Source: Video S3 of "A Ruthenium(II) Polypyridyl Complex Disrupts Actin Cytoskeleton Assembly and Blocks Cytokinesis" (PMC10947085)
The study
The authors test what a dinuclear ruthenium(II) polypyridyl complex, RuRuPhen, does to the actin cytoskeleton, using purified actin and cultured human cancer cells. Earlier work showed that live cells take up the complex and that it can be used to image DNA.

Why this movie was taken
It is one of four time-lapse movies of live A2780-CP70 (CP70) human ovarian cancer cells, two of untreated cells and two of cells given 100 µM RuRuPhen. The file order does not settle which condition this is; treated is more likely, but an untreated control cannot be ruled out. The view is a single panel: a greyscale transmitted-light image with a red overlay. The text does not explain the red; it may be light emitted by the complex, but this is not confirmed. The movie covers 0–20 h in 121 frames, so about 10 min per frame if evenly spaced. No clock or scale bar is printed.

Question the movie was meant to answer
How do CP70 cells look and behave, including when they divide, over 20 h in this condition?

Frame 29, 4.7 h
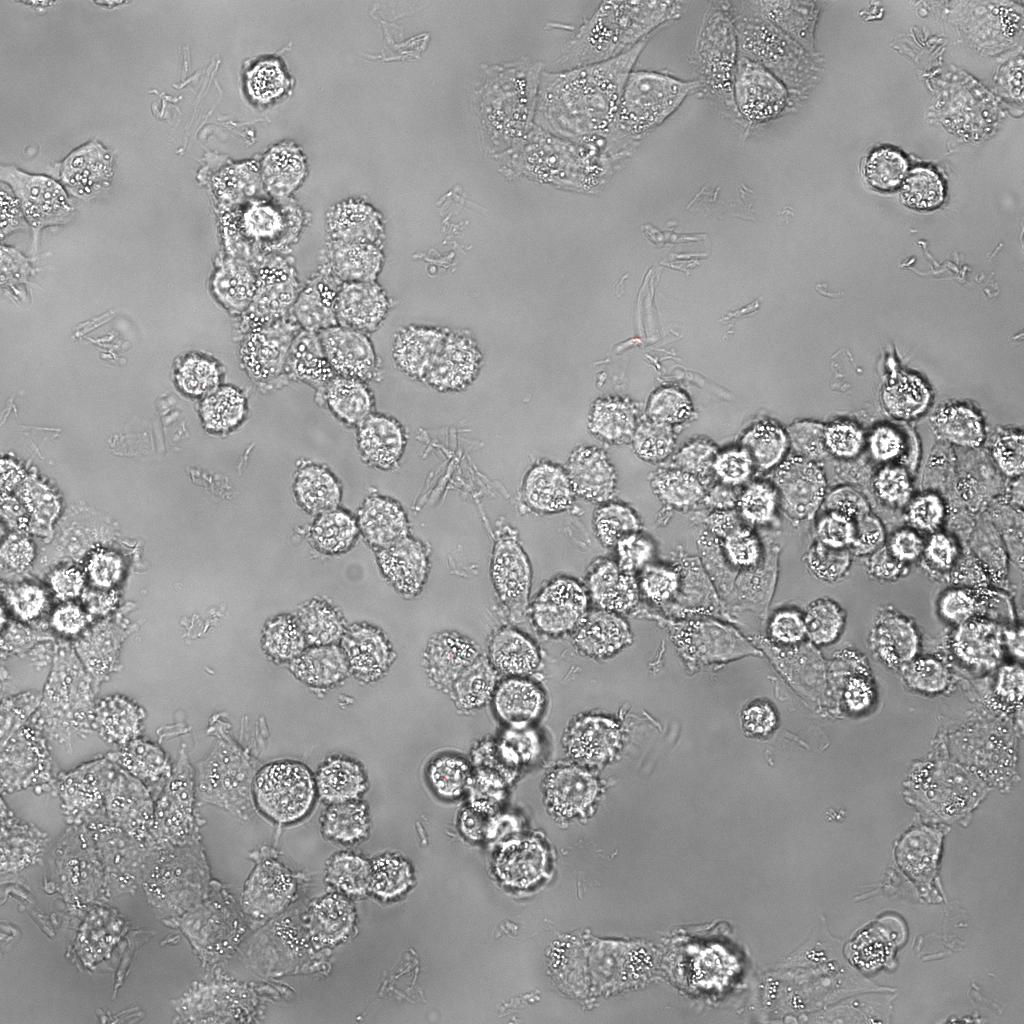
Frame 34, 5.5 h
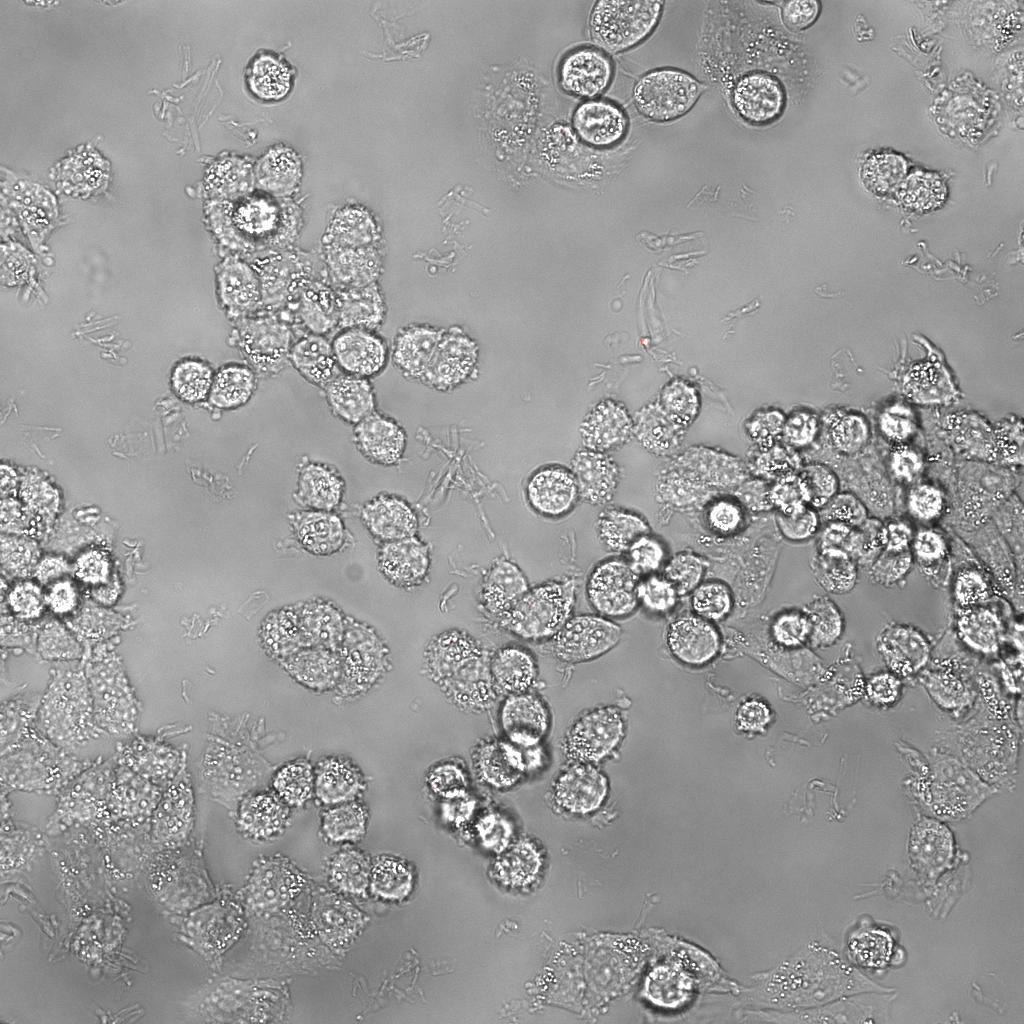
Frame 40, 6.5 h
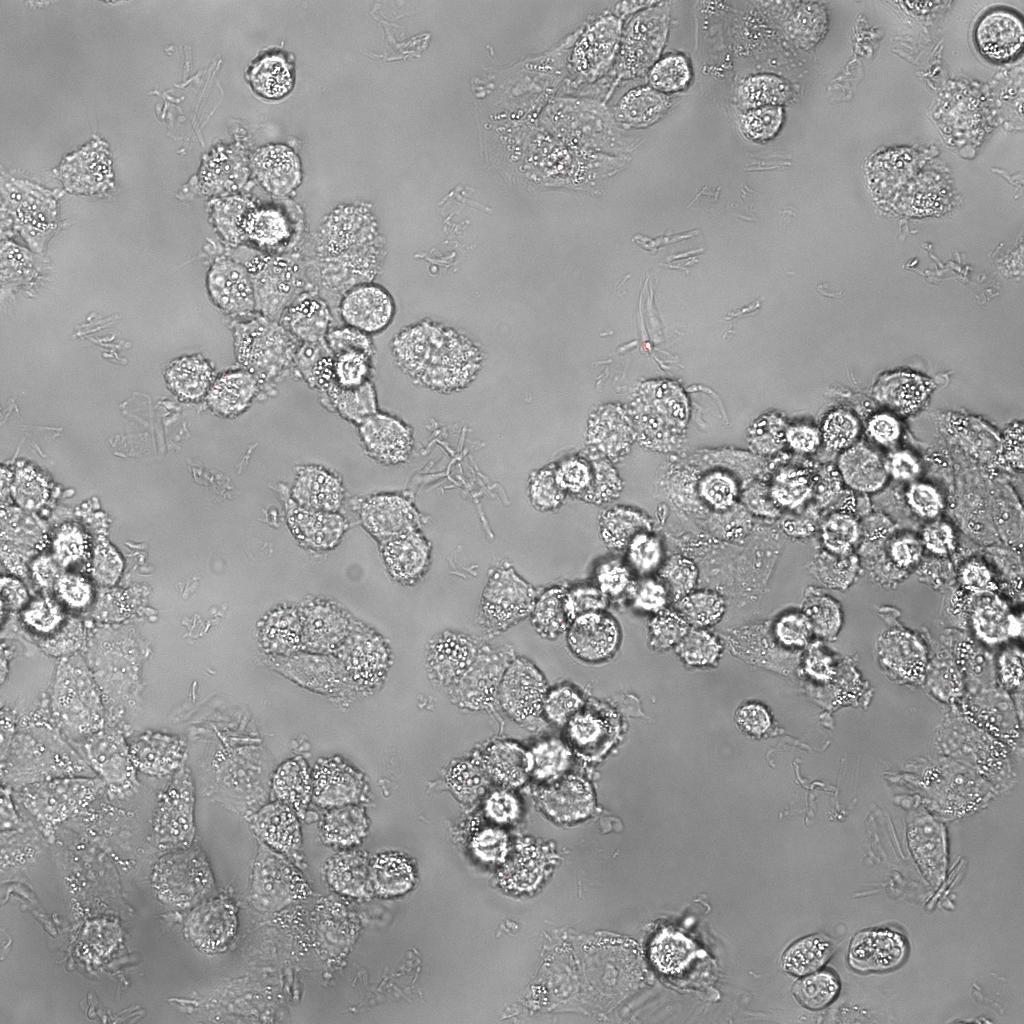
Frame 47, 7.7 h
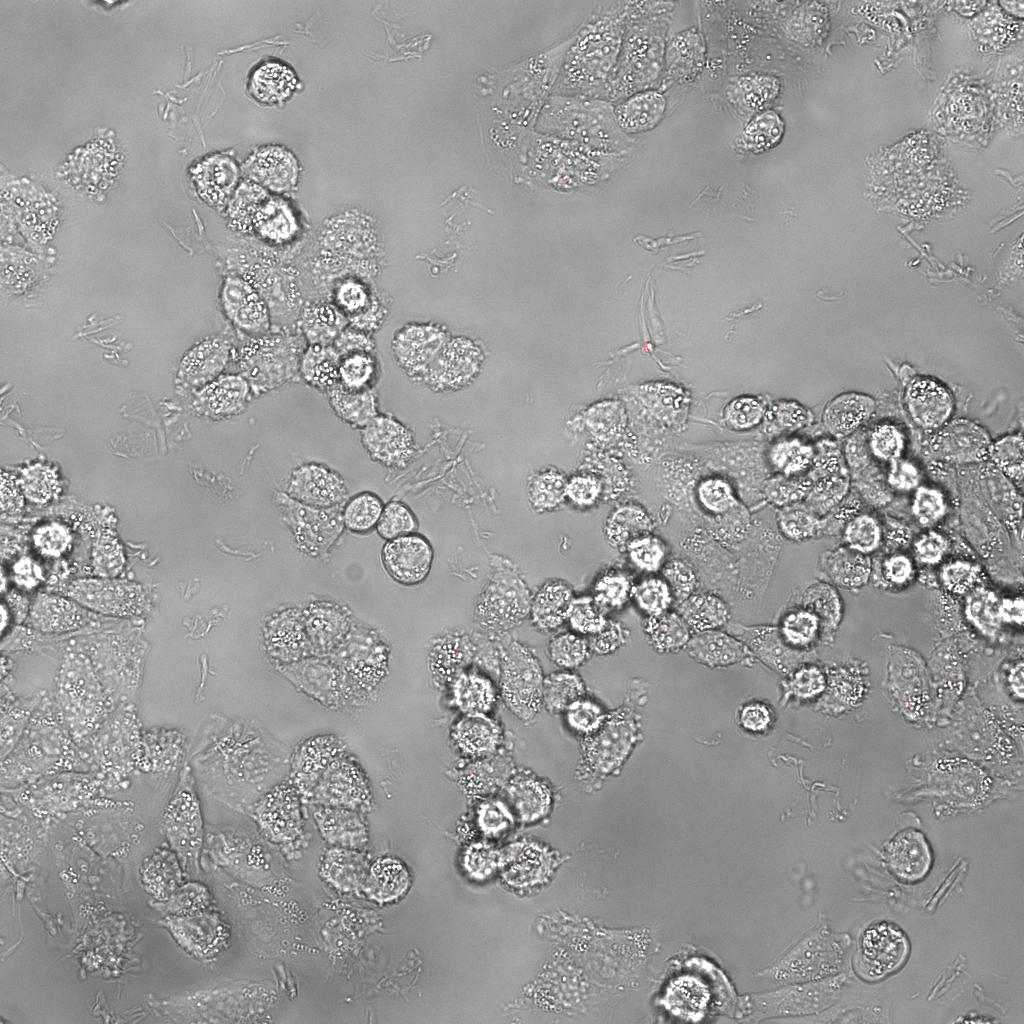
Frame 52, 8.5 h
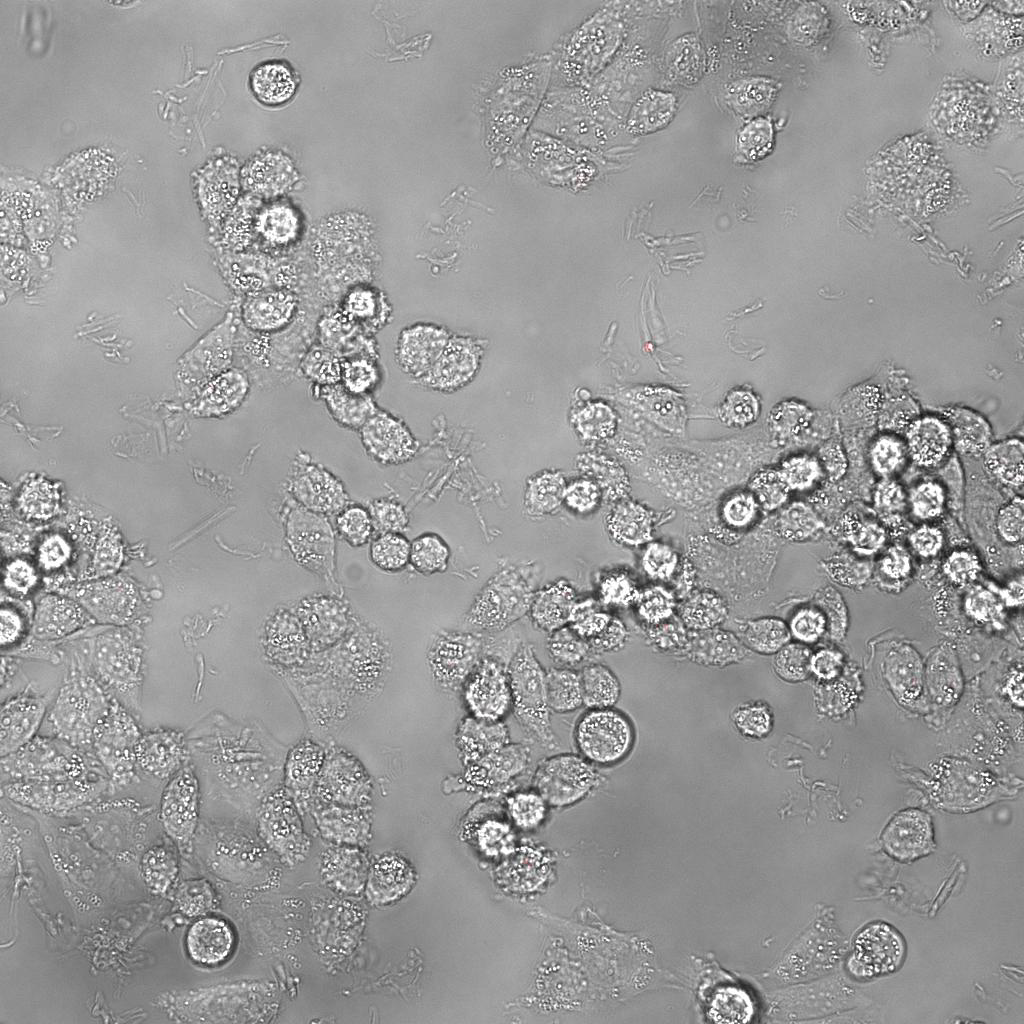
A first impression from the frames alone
A sister pair merges into one outline and does not visibly separate or divide again. Seen: the triangular cell gives two round daughters at 4.5 h; from about 6.5 to 7.7 h they become one granular, spiky patch whose internal boundary is hard to see, and the patch remains about the same size and place to 20 h. Inference: strong sister adhesion is likely, but a late furrow regression giving one binucleate cell would look the same and is a missed failure mode when only furrowing is scored.

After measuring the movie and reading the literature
Newborn sister cells blur together, then look two again
One pair of newly divided drug-treated cancer cells flattened together until the line between them was hard to see, but a notch and parts of that line came back hours later, and untreated sisters did much the same, so this looks like ordinary contact between sisters, although the membranes and nuclei were never labelled.

What cannot be tested comes first: with no nuclear or membrane label, this movie cannot show directly whether the pair became one cell. The case rests on one treated pair.

A cell near the upper right rounds up and gives two round daughters at 4.5 h. The cleft is plain for about an hour. From about 6 h the daughters flatten against each other, and between about 7 and 9 h they look like one granular, spiky patch. That part of the first reader's observation is right.

The claim that the single outline lasts to 20 h is not. I scored every frame from 9.3 h on by eye, unblinded: a notch or line between the two lobes is clear in 47 of 65 and unclear in 18. The evidence is mostly a notch; a line through most of the patch is clear in only 6 of 65. A line filter gave mixed results. Line strength did not differ from that inside single cells, and the filter found the cleft direction in only 2 of 8 frames where the cleft is obvious. Direction did differ, 49 of 86 pair frames against 5 of 32 and 2 of 19 in two single cells. I treat it as weak support.

Is this a mark of the drug? Figure S6a matches this field to RuRuPhen and other1 to Control. Both untreated pairs followed also blurred, one clearly and one weakly, and the paper's untreated panel in Figure 5a shows the same. In the other treated movie, none of three divisions followed did so. These few, hand-picked pairs show that blurring can occur without drug; they do not give rates.

The best explanation is ordinary spreading of sisters in contact, with poor brightfield contrast where thin margins meet (about 86%). The cause is inferred. Late regression to a binucleate cell is a known outcome of disturbed actin (PMC10908825) and stays possible at about 6-7%; the returning notch argues against it, and the source states that the drug gives no binucleate cells. A persisting thin bridge, the paper's own claim, is untestable in this pair.

No second division by 20 h means little: 15.5 h is short for a cell cycle, and Figure S8 reports growth arrest and more G1 cells. That the patch stayed the same size was not measured, because segmentation failed. The nearest known work is the source paper itself; nothing of weight is left as new. Frame 1 of the file is a copy of frame 47 and frame 2 is partly black, which does not affect this result.

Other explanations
1) Late furrow or bridge regression to one binucleate cell: about 7%. For: boundary hard to see at f43-56; a through-line in only 6 of 65 later frames; actin drugs can cause bridge regression (cited in PMC10908825). Against: returning notch and line (47 of 65), separate-looking lobe margins at about f95-101, and the source says the drug gives no binucleate cells. Decisive test, nuclear and membrane labels, not available.
2) Drug-specific adhesion of sisters: about 4%. Against: 2 of 2 untreated pairs also blur, and 0 of 3 treated divisions in other4 do. Numbers are too small to compare conditions.
3) Focus change as the main cause: about 3%. Debris and neighbours stay sharp at f39-61; small focus changes were not measured.
Separately, a thin uncut bridge (delayed abscission) could coexist with any of these; no bridge is resolved here, so it is untested and I give no probability.

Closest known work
Nearest: PMC10947085 (opened, source): same movies; Fig. 5a prints an untreated pair blurring and the text denies binucleate cells; it does not describe this pair. Left as new: only that one treated pair blurs too, which is not a finding of weight. PMC5702049 (opened, one passage): about 70% of sisters in intestinal organoids remain neighbours; other tissue, boundary visibility not addressed in the passage read. PMC10908825 (opened, passages): about 22% of dividing cells become binucleate after cofilin-1 loss, a fraction by late bridge regression; the known form of the rival, followed in time-lapse with many cells. PMC5331220 and PMC9730121: not opened, abstracts only (abscission mechanics).

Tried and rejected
Texture segmentation for area and solidity: failed after about f38, merged with neighbour and debris. Line contrast as boundary detector: no separation from single cells and weak positive control; only orientation differed. An other2 cell (x 380-580, y 420-620) left the view before dividing, not used. A treated neighbour dividing in main at f78: daughters overlap, could not be judged, so not counted. Abscission time: no bridge resolved at about 10 min per frame. Earlier draft counted 2 divisions in other4; it is 3.

